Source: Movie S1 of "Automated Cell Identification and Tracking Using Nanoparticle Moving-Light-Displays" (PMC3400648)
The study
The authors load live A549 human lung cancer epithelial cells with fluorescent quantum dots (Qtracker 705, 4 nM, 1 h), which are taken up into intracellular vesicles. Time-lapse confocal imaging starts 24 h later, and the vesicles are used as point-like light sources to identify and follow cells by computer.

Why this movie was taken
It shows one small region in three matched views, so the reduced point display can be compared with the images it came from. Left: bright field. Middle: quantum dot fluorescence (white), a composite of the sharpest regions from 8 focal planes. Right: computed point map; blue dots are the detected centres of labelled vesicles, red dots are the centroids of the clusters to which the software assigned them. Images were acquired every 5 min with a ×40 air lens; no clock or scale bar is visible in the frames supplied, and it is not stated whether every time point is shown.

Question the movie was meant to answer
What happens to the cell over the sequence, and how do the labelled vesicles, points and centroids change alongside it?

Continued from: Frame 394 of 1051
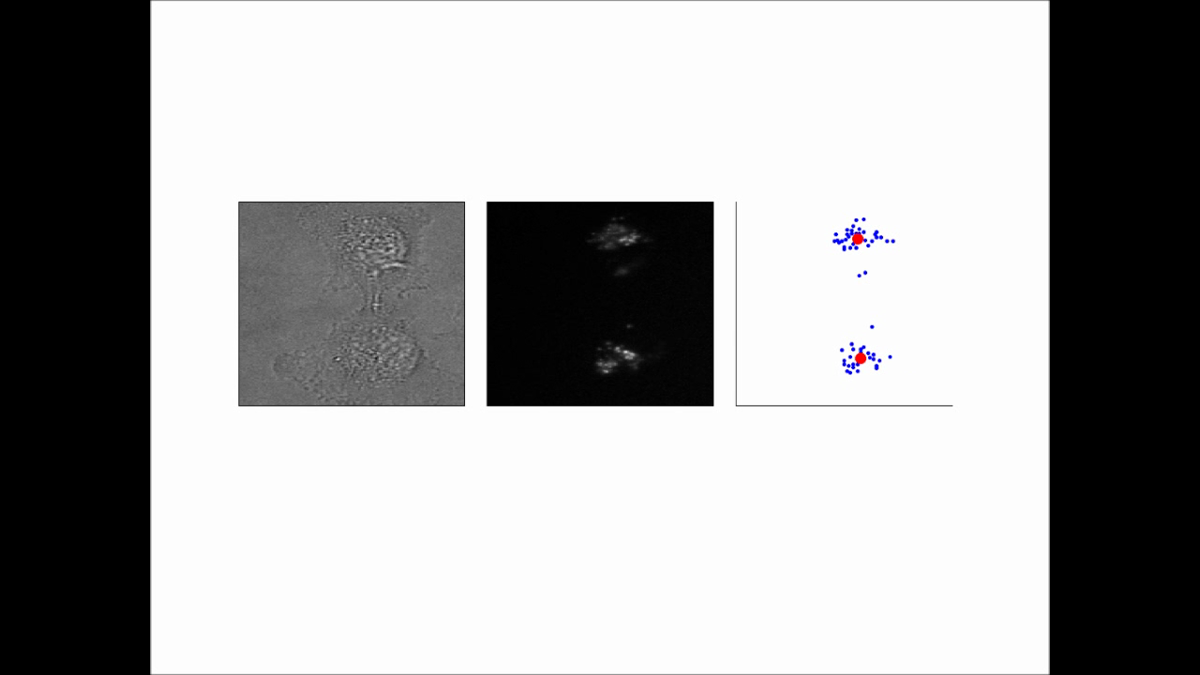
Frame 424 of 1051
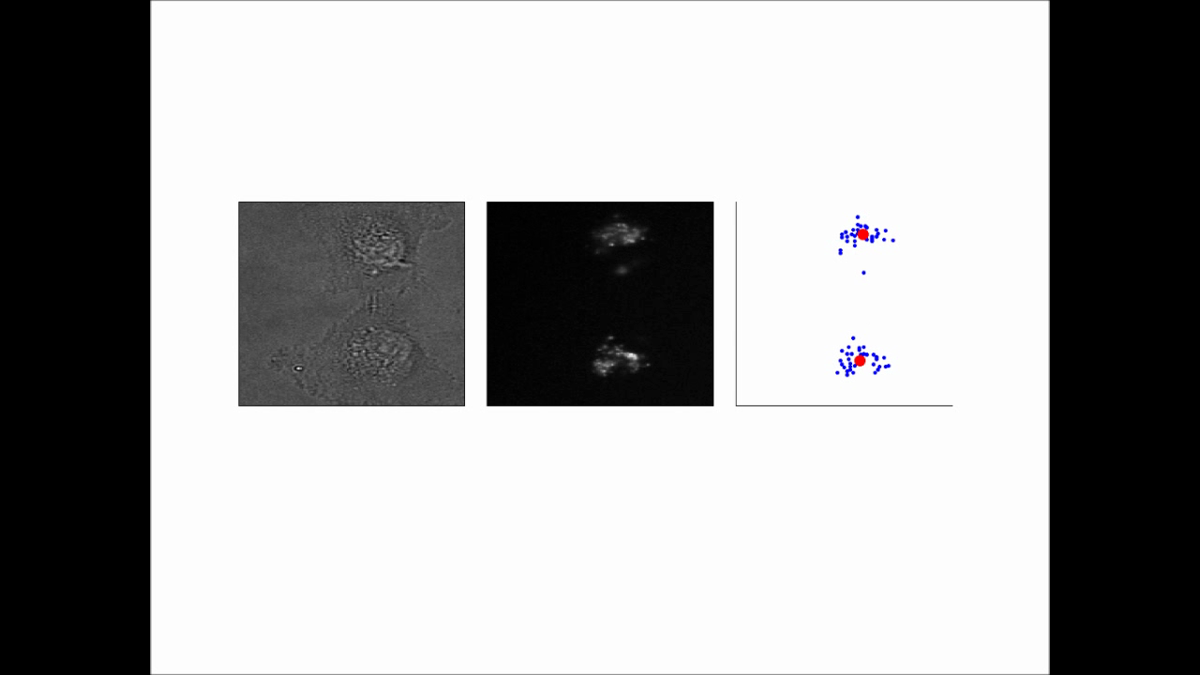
The daughters are still thinning and widening at their edges while their cell bodies stay almost in place. The lower one has broadened its tongue into a fan, whose long margin now runs nearly straight from beside the bridge to the tip. Probably actin assembly filled the sheet while tension kept its edge taut between adhesions. The upper daughter's opposite flank has become a clear inward arc, consistent with contractile cortex strung between anchors. A refractile body lies over the fan without quantum dot signal; similar particles have drifted across the bare substrate since cytokinesis, changing place at each time point, so this is most likely loose debris rather than a vacuole.

The bridge's crossbar persists but less strand is distinct toward the upper daughter, perhaps because thin cytoplasm now surrounds it. Abscission cannot be confirmed or excluded.

The upper daughter's vesicle group has shifted away from its sister and off the open side, slightly increasing centroid separation. The lower group has broadened with more detected points, supporting crowding or focus as the cause of earlier dips, but none has entered the fan.

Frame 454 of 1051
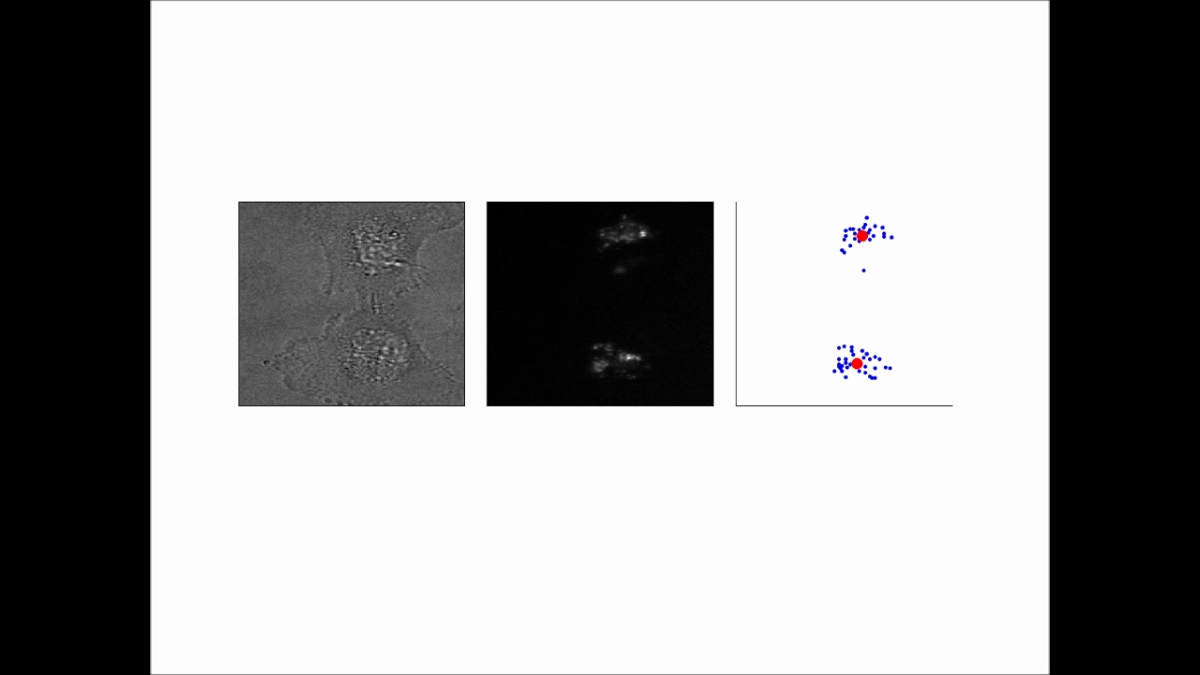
Both daughters now hold their edges between adhesions, with contraction shaping the upper one and protrusion the lower. The upper daughter's two flanks are smooth inward arcs, the open-side one ending in a pointed corner beside the bridge. Cortical actomyosin probably pulls on anchored corners there, while a ragged fringe persists on the other side of the bridge. The lower daughter has lost its taut, straight margin: a ruffled lobe beside the bridge and the rounded fan now meet at a notch, suggesting separate sites of actin assembly. Sharper focus may exaggerate these outlines. The crossbar remains, so abscission still cannot be judged.

A refractile particle now lies just outside the fan's tip, as expected of drifting debris. A new refractile granule in the upper daughter, by contrast, coincides with its brightest label, perhaps an enlarged late endosome or lysosome.

The centroids barely move, and no detected vesicles enter the fan, so the points still miss this edge remodelling.

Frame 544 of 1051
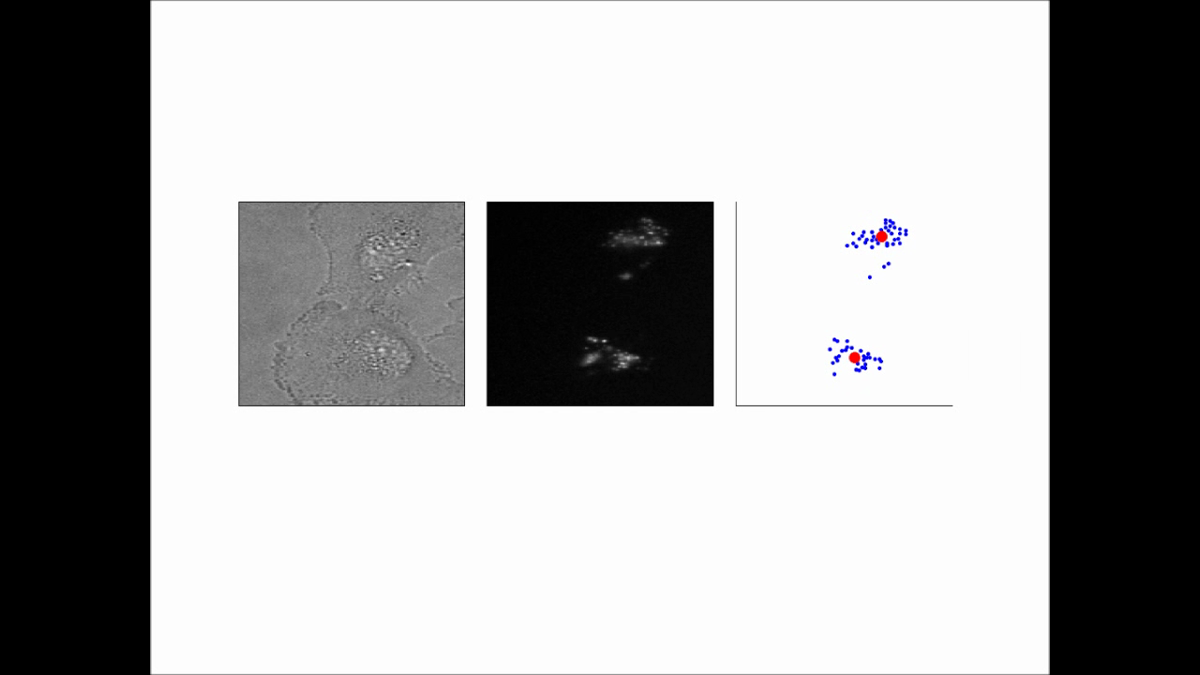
The lower daughter has become clearly polarized: its separate lobe and fan have merged into one broad, rounded lamella with a ruffled edge, while its granular body stays toward the opposite side. The notch filled while the fan's tip hardly advanced, so actin assembly probably joined neighbouring protrusion sites rather than driving the cell forward.

The upper daughter's body has instead moved away from the open substrate. Its concave edge on that side stays largely in place, leaving a widening, granule-poor sheet behind the body. That suggests the adhesions hold while the nucleus and organelles are moved inside the cell. The bridge's crossbar lasts partway through the interval but is no longer distinct; abscission, overlap by thin cytoplasm or focus could explain this.

The upper vesicles and centroid follow that shift, with three points now left near the bridge. The lower centroid barely moves because detected vesicles still avoid the lamella. Centroid separation stays similar, but their axis tilts: the points catch body movement, not edge growth.

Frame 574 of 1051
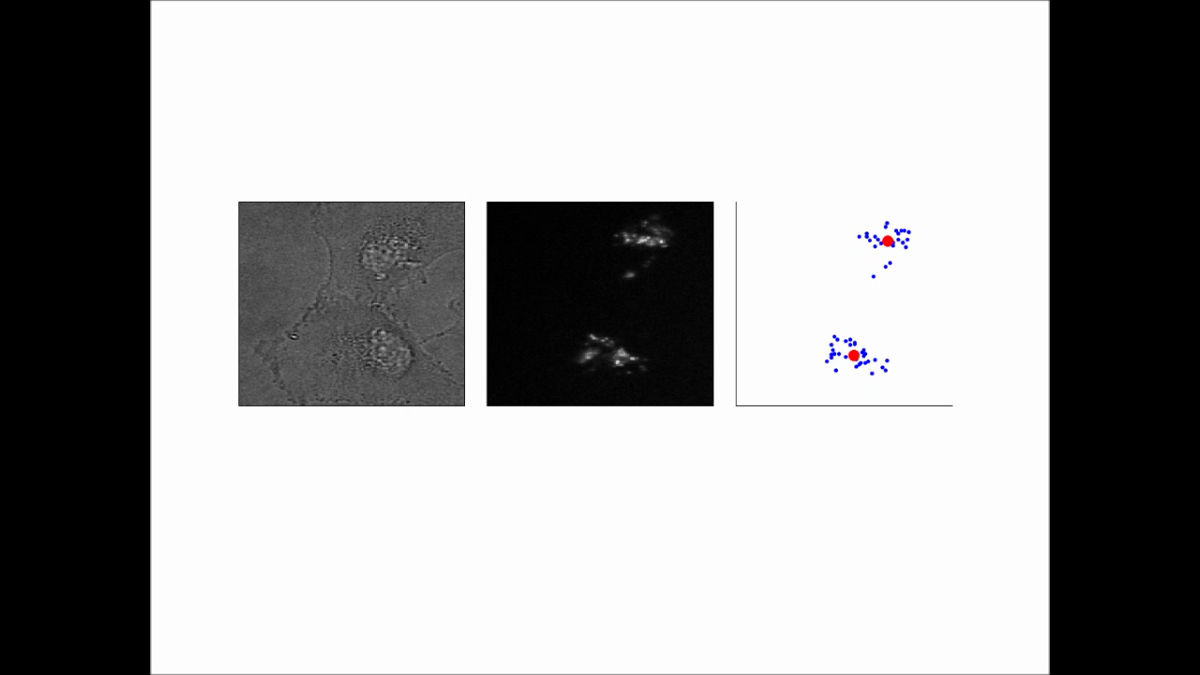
The lower daughter is reshaping its lamella rather than moving. Its rounded shoulder beside the bridge has straightened into a ragged diagonal, while a faint flap now reaches beyond the former rim at its outer tip. Probably cortical tension straightens one stretch while actin assembly extends another. The cleft between the daughters has filled, so their open-side margins nearly form one line; thin sheets could be touching or overlapping, and weaker contrast hides the junction. A small bright bar is again visible at the bridge, so its earlier disappearance need not mean abscission.

Each raised oval now looks like a nucleus that excludes vesicles. The upper daughter's vesicles lie mainly beyond it, with three still on the bridge side. In the lower daughter they flank it largely toward the lamella, perhaps around a centrosome facing that front.

The upper daughter's vesicles pack together, with fewer detected points but bright label, again suggesting merged detections. Its centroid shifts slightly away from the open substrate; the lower one barely moves, again missing the edge changes.

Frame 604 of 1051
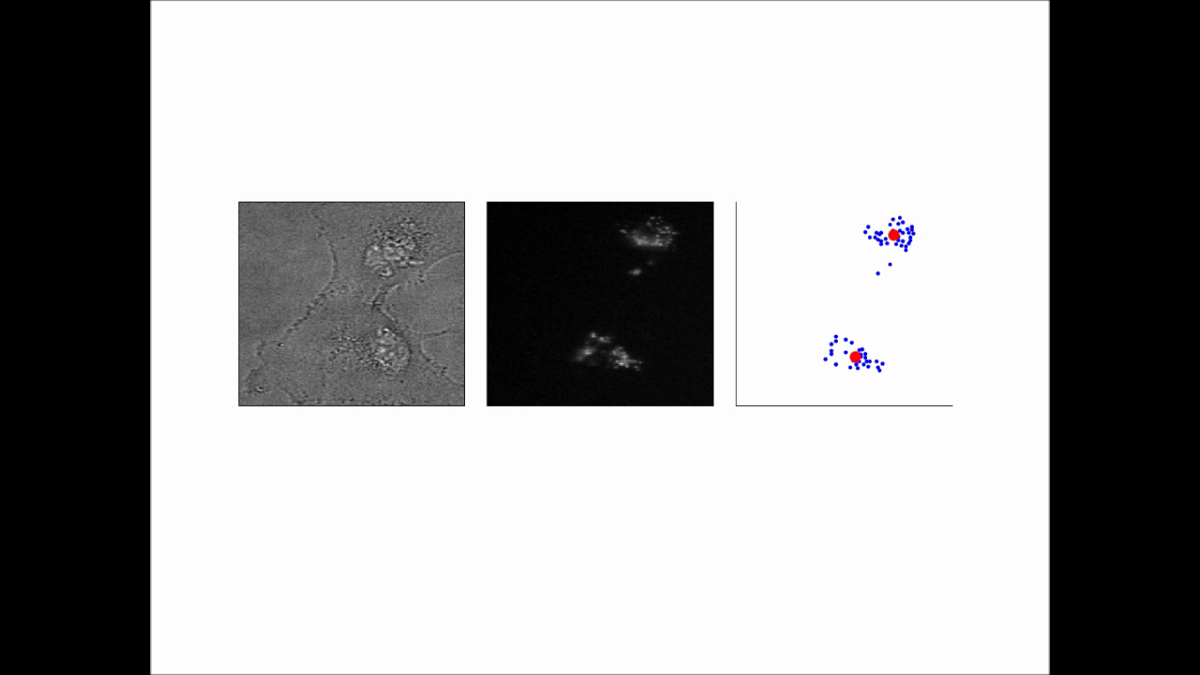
Both daughters now hold taut edges around lasting attachment points, while the lower one keeps extending its outer tip. That tip has advanced beyond the old rim into a ragged corner, supporting the earlier reading of the faint flap as new protrusion. Facing away from the open substrate, the margins bow inward: both daughters' edges meet in a sharp notch at the bridge, and the V-shaped gap between the lower daughter's side strands has become a rounded arc. Cortical actomyosin is probably pulling thin cytoplasm tight between adhesions, although sharper focus may exaggerate this. The small crossbar remains at the notch, so abscission is still unresolved.

The upper daughter's packed vesicles have opened into a rounder group with many more detected points, again favouring merged detections over lost cargo. Its centroid moves about 1 µm off the open side and 1.5 µm away from its sister, but the fluorescence itself shifts only about 0.7 µm, off the open side, and the nuclear region moves by a similar small amount. The daughter's body is therefore still drifting slowly, and the centroid's extra step away from its sister mostly reflects which vesicles are now resolved. The lower daughter's centroid barely changes and misses the advancing tip.

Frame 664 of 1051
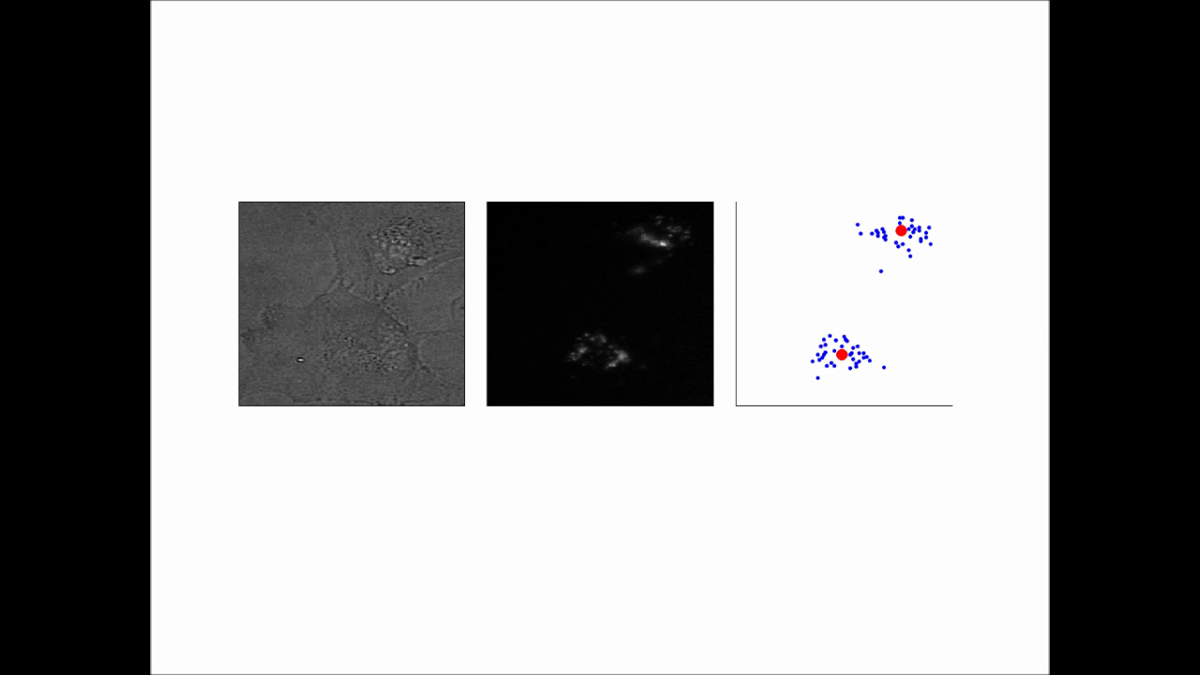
The lower daughter is advancing its lamella toward the open substrate, and its vesicle-rich cytoplasm now follows. The ragged diagonal margin has pushed outward into a broad front with a small ruffled patch, probably through sustained actin assembly and new adhesions. A faint convex edge now crosses between the open-side corner and the notch at the old bridge, where the daughters' sheets previously could not be told apart. They therefore seem to meet or overlap as two distinct sheets. The crossbar is no longer distinct; that fits abscission, but weak contrast could also hide it.

The lower daughter's raised nucleus has faded more than its sister's, so it has probably flattened, although focus may contribute. Its vesicles now lie mostly on the lamella side of that nucleus, perhaps drawn toward a centrosome facing the front, and its centroid shifts the same way. The upper daughter's vesicles spread into a wider band while its centroid drifts away from the open side. Centroid separation grows and its axis tilts, so the points now catch the daughters' diverging organelle positions, though still not their edges.

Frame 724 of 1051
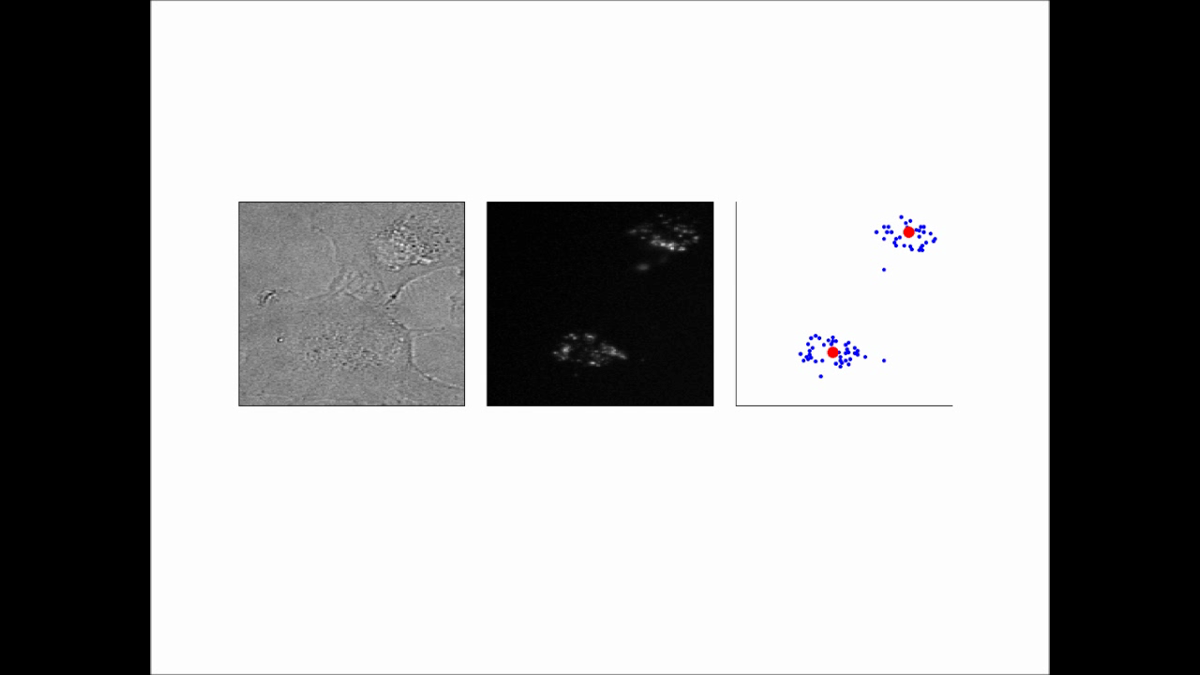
The lower daughter is still moving toward the open substrate, its organelle-rich cytoplasm following the lamella. Its front has edged outward, and the ruffled patch there is now a sharp, dark fold, probably actin-rich membrane lifting off the substrate. No raised nucleus stands out, and its granules are spread thinly, as expected of a flatter cell, though focus has also changed. On the opposite side, one anchored strand separates two taut inward arcs, so adhesions still hold its rear.

A patch of fine folds has appeared where the sisters' sheets meet, supporting overlapping or pushing edges of two cells. A dark spot beside the notch could be a midbody remnant; abscission is still unproven.

The upper daughter's trailing vesicles have rejoined its compact group, leaving one lone point near the bridge. Its centroid shifts away from the open side while the lower centroid moves toward it, so their axis tilts further. One faint lower vesicle stays behind near the rear.

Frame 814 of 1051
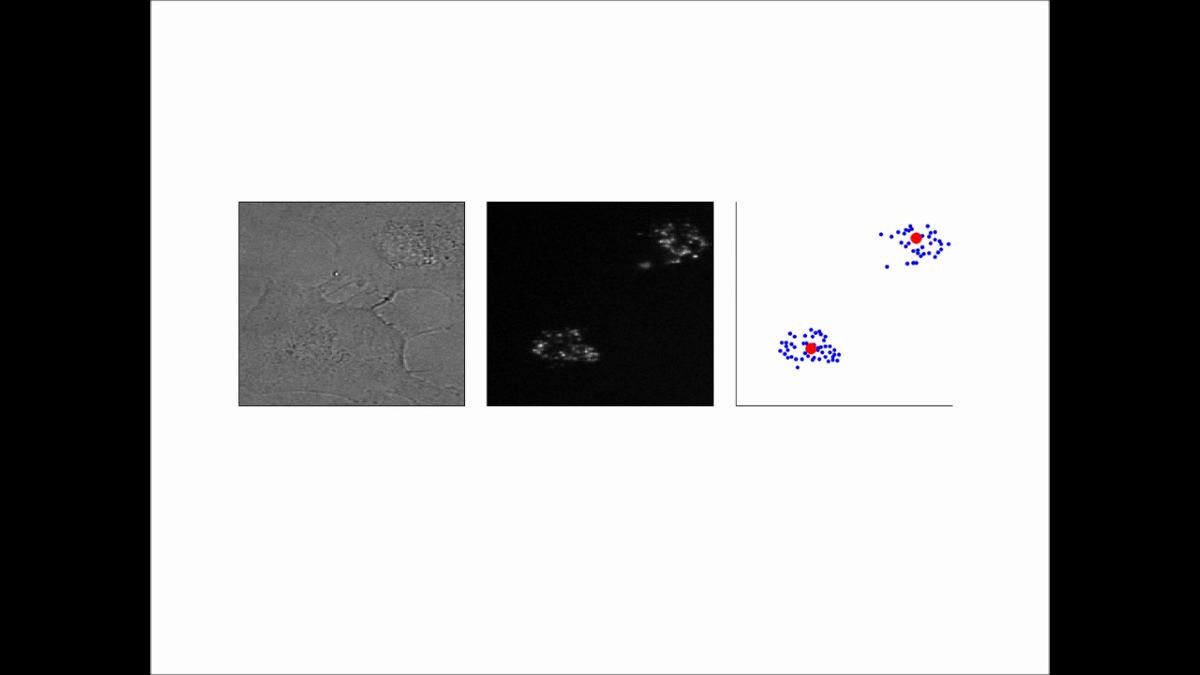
The lower daughter is now organized like a migrating cell, with its vesicles ahead of its nucleus and a contracting rear. Its ruffled fold first unfurled into a ragged lamella that pushed out along the front. That edge then smoothed and drew back slightly, so protrusion probably outran stable adhesion. At the rear, the arc farther from the bridge has deepened and the margin has crept forward, as expected of actomyosin pulling against the remaining anchor. A faint oval, probably the nucleus, lies between the vesicle cluster and this rear, supporting the suggested front-facing centrosome. A long edge facing away from the sister has become visible, either this daughter's flank or a neighbour's.

The folds between the sisters now form a looped patch, strengthening the case for overlap. The dark bar at their notch persists, so abscission remains unproven.

The lower centroid moves toward the open side, and its rear stragglers are no longer detected. The upper one shifts slightly the other way, with several vesicles trailing bridgeward.

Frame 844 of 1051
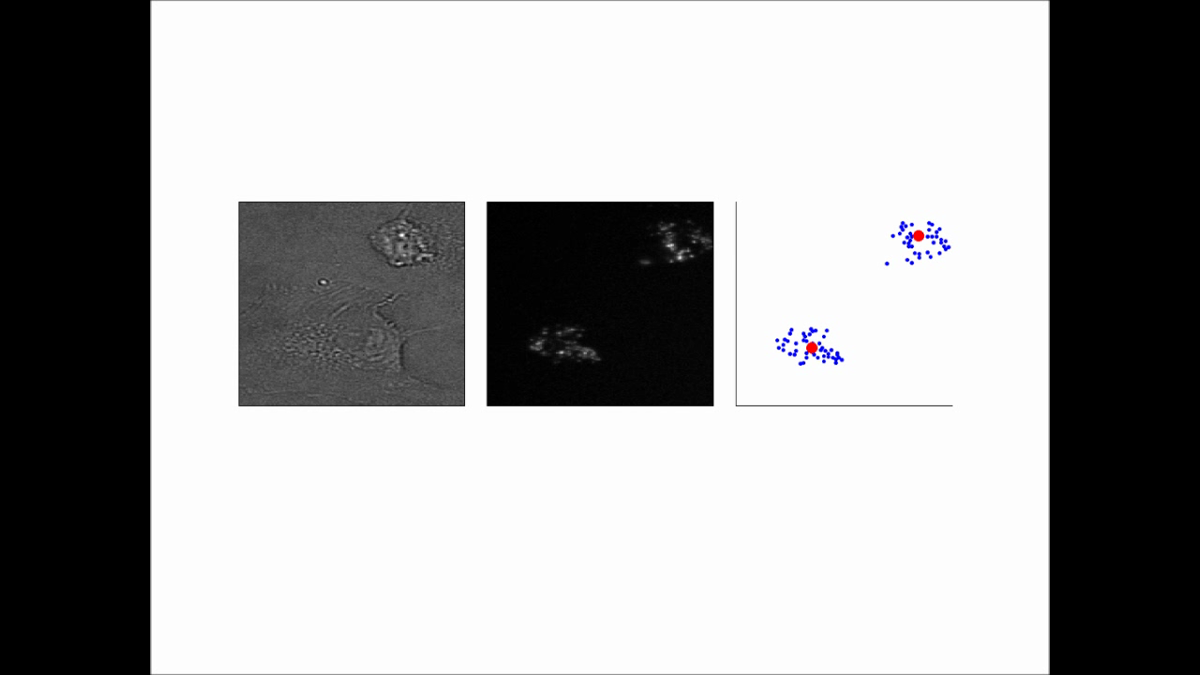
The lower daughter keeps its migrating layout, with little net movement. Its nucleus now stands out as a clear oval between the vesicles and the anchored rear, which supports the earlier faint identification. Nearly parallel arcs have replaced the looped patch and run across the cytoplasm toward the sister. They could be contractile actin arcs or membrane folds, though focus has shifted too, and that may also be why the open-side front has faded. A small bar persists at the notch, so abscission is still unproven.

The upper daughter's raised, granular central region has turned refractile, with an angular, steep border. The change fills nearly the same outline as that region did 5 min before and coincides with the focus shift, so most likely the daughter's own thick centre is now rendered differently or has thickened; a rounded cell or debris lying on top is less likely. Its granules and label still extend well beyond this body, so the whole cell has not rounded up, and mitosis is not indicated. The labelled vesicles lie along one side of it and circle a darker gap there, so which of the two holds the nucleus is less certain than before.

Both centroids barely move. A few of the upper daughter's trailing vesicles have rejoined its main group, while the lower group has loosened, with a tail along one side of its nucleus. The points miss the refractile change.

